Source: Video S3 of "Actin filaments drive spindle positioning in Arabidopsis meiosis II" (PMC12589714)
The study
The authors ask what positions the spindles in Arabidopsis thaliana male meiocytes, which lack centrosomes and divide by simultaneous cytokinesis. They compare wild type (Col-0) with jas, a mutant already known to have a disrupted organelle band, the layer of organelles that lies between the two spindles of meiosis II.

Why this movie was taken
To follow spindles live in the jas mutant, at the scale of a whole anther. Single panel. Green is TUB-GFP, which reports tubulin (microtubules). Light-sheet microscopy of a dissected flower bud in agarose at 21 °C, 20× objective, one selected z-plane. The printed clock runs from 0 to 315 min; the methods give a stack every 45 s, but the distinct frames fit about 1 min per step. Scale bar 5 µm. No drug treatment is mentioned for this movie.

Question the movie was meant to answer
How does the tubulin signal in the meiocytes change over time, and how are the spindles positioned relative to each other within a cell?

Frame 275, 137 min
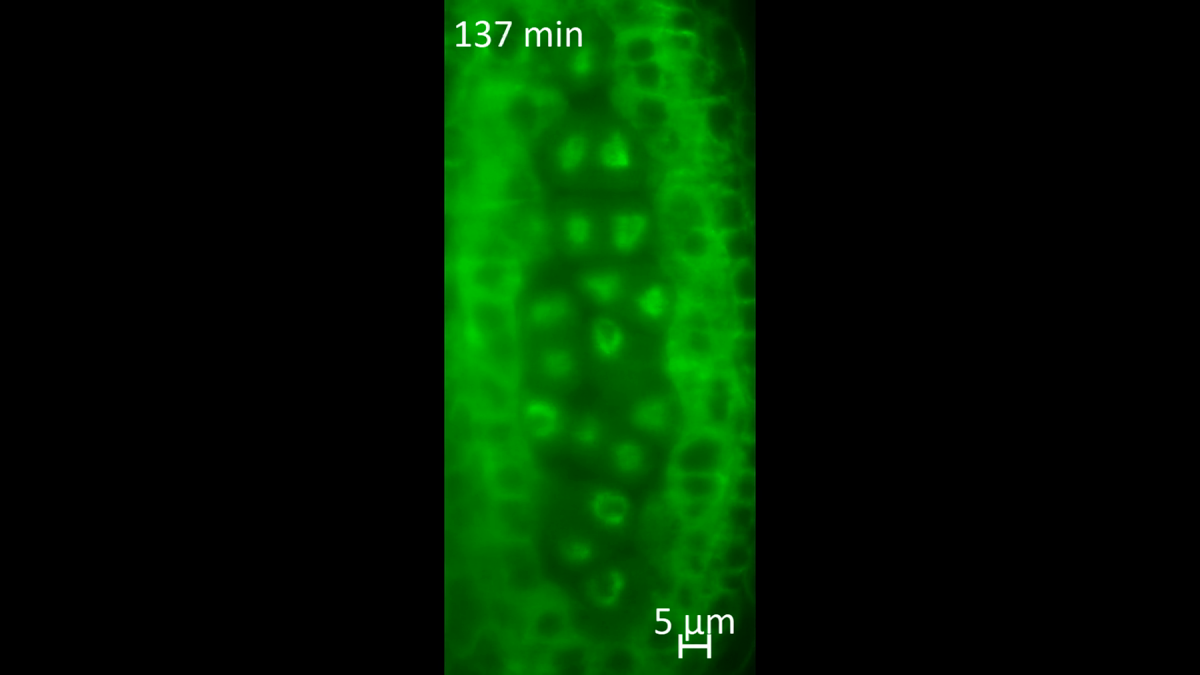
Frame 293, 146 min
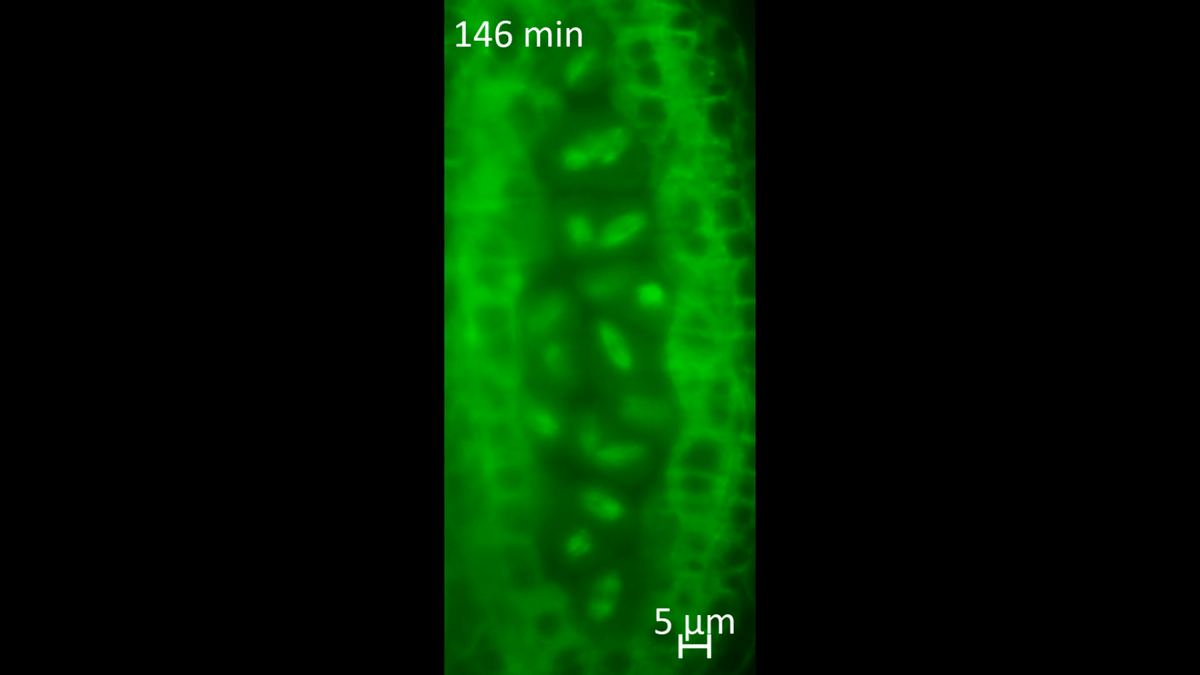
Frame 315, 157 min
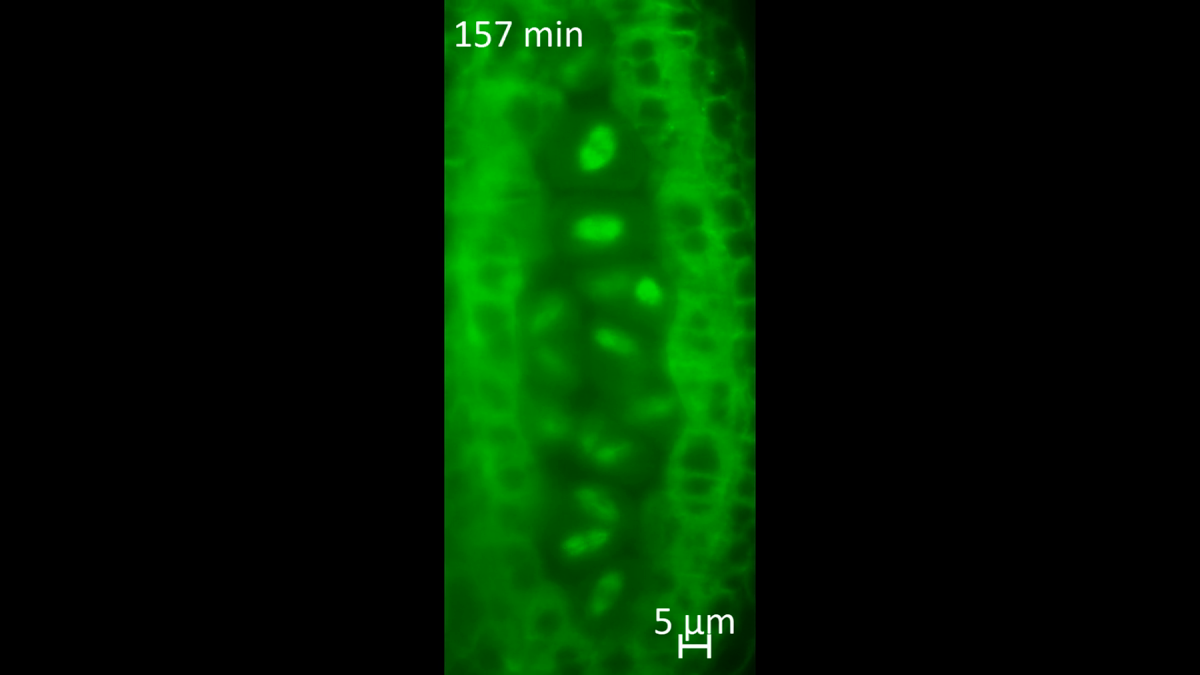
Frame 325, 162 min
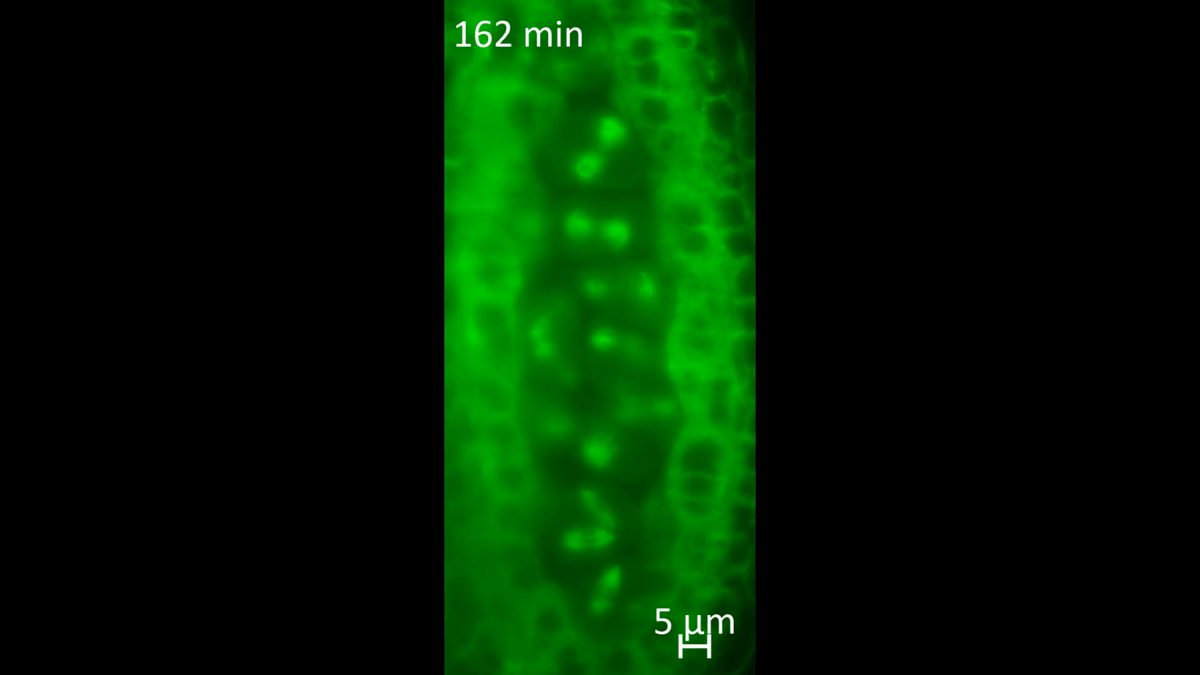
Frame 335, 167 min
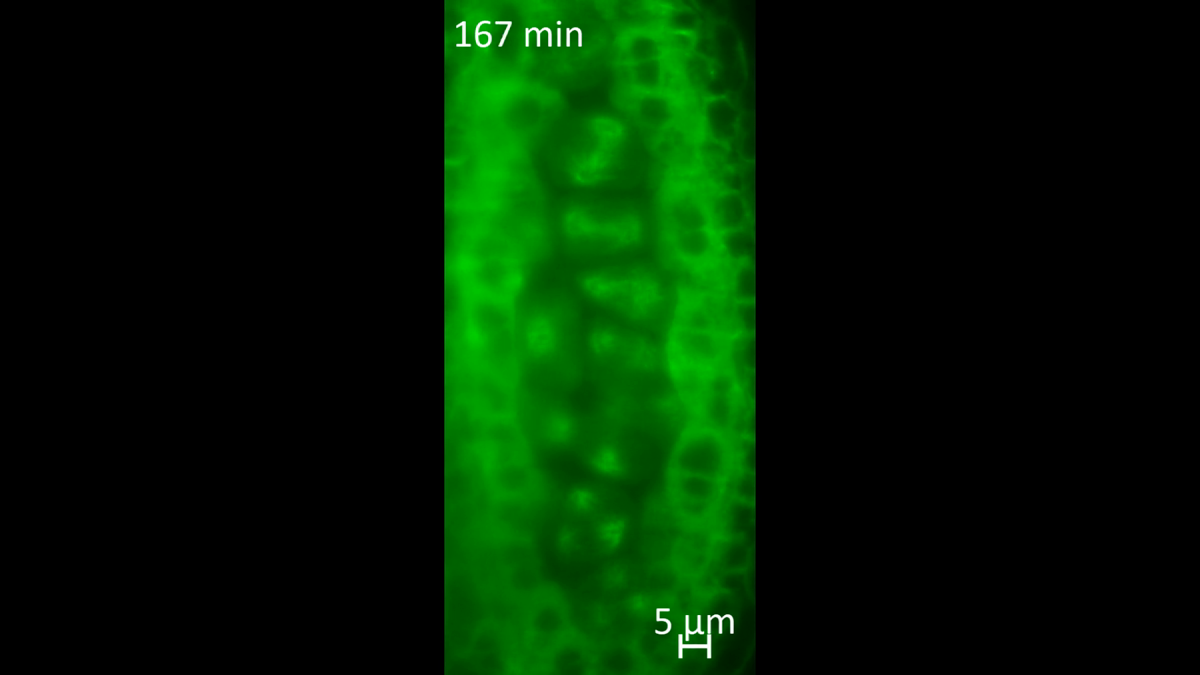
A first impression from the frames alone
Merged spindles take different axes: the topmost turns toward the column, the second stays across it. In both cells the sister arrays start side by side across the column. In the second cell the merged spindle stays on the line joining the two originals. In the topmost it rotates from crosswise at 146 min to steeply oblique at 157 min and divides along that new axis. So the merged axis is not simply inherited from the first division. The topmost cell looks rounder and taller and the second looks like a wide, flat box, so cell shape may orient the merged spindle once the organelle band no longer does (inference).

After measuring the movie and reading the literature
Fused spindles settle on different axes
In two neighbouring pollen mother cells of an Arabidopsis mutant, the two second-division spindles fuse; in one of the two the fused spindle ends up steeply oblique and in the other it stays across the anther column, for a reason this movie cannot settle.

What cannot be tested comes first. There are two fused pairs, in one anther and one optical plane, so no cause can be established, and tilt in depth is not excluded.

Arabidopsis male meiocytes keep their two second-division spindles apart with a band of organelles. In jas the band is disrupted and spindles can fuse. The first reader saw that two neighbouring fused spindles took different axes and suggested that cell shape decides.

The difference is real in 2 of 2 cells scored. In the topmost, the fused outline goes from 14-18 degrees at 142-147 min to 49 at 157 and stays there through anaphase; the magnified movie of the same cell gives 20-23, then 55-62. In the second it goes from about 10 degrees to 2, then about -10. Both first-division spindles were crosswise. Drift, clipping and focus do not explain it.

The word 'rotates' needs qualifying. Before contact the topmost cell's arrays are already steep and side by side, so the early crosswise axis belongs to their joined outline. That outline becomes almost round, and its extents do not fit a turn without shortening. A turn with shortening remains possible: the second spindle shortens too, one extent regrows from 5.1 to 7.1 um, and weak internal texture dips to 35-36 degrees rather than holding the final axis. In the second cell the right array swings from 61 to 29 degrees, meets the short left array end to end, and straightens on the joining line, which is not the mean of the two array angles.

Cell shape fits 1 of 2. The second cell is a crosswise box (ratio about 1.3). The topmost is nearly round (1.05-1.13), its weak long axis lies roughly perpendicular to its final spindle, and a nearly identical outline held a crosswise spindle in meiosis I. Contact geometry fits the topmost clearly and the second loosely; I give it 0.45 as an inference.

Turning without a resolved merger was seen in one jas spindle, and more modestly in one wild-type spindle. No independent fused pair was found in the three other movies.

The source paper reports distance, fusion and dyads/triads and draws oblique spindles, but measures no fused axis or cell shape. Fused plates are known from fixed potato meiocytes. What is left as new is a small detail: the axis of two fused pairs, followed live. The recorded z-stacks could test whether array angle at contact or cell long axis predicts it.

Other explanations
1. Real turning of the fused spindle while it shortens, about 0.25. Not excluded: the second cell shortens too, the 110 deg extent regrows and texture shifts. Only a turn without shortening is excluded. Jas cell 4 shows one in-plane spindle going from 113 to 161 deg at 143-153 min. A WT spindle goes from about 23 deg (149 min) to 10-14 (161-164) and 174 (167 min); its further change to 156 deg by 173 min falls in late division and is weaker evidence.
2. Cell shape (the reader's inference), about 0.2. Fits 1 of 2: the second cell is 23-24 x 18 um in most frames, ratio about 1.3, long axis crosswise, matching its spindle. Does not fit 1 of 2: the top cell is nearly isotropic (1.05-1.13), its weak long axis (139-163 deg) lies roughly perpendicular to the final spindle, and a nearly identical outline held a crosswise spindle in meiosis I. It may still permit freedom in a round cell. Outlines are 2D, unlabelled and weak at the top cell's apex.
3. Tilt in depth as the main cause, about 0.1. Not testable on one plane. Against: both anaphase poles and later two nuclei are in plane on the new axis.
4. Actin pulling (the paper's model) explains convergence; it states no prediction for the fused axis and no actin signal is in this movie.

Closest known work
Nearest: PMC12589714 (source, opened): same movies, convergence and fusion reported. New here is only the measured axis of 2 fused pairs and the order in which it arises.
PMC10933213 (opened, passages on fused/parallel plates): potato with JASON-related alleles; normal, parallel and fused metaphase II plates counted in fixed spreads; no live axis or cell shape. It cites De Storme & Geelen 2011 on a parallel/fused spindle mechanism in jason, which I did not open.
PMC6559805 (opened, passages on cell shape and metaphase II): live Arabidopsis meiocytes, cell shape and microtubule array classified in WT and tam; the passages read do not treat fusion.
PMC5509662 and PMC2581889 (search abstracts only): parallel, fused, tripolar spindles in heated poplar; AtPS1 and diploid pollen.
No live record of a fused meiosis II spindle axis was found in 8 searches of open-access titles and abstracts; Brownfield 2015 was searched for and not returned, so it was not read.

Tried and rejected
Drift, repeated frames, clipping and focus loss as causes. Turn without shortening (fails the extent test). Long-axis test with traced outlines (fits 1 of 2). Structure-tensor texture angle (low coherence, and partly against my reading). A third fused pair in the lower cells (partners out of plane or not assignable). The lower WT spindle in S2 was too round and dim for a stable angle. My earlier statement of a 45 deg WT turn was narrowed because its last part falls in late division. My earlier extent argument was narrowed because the second cell shortens as well.

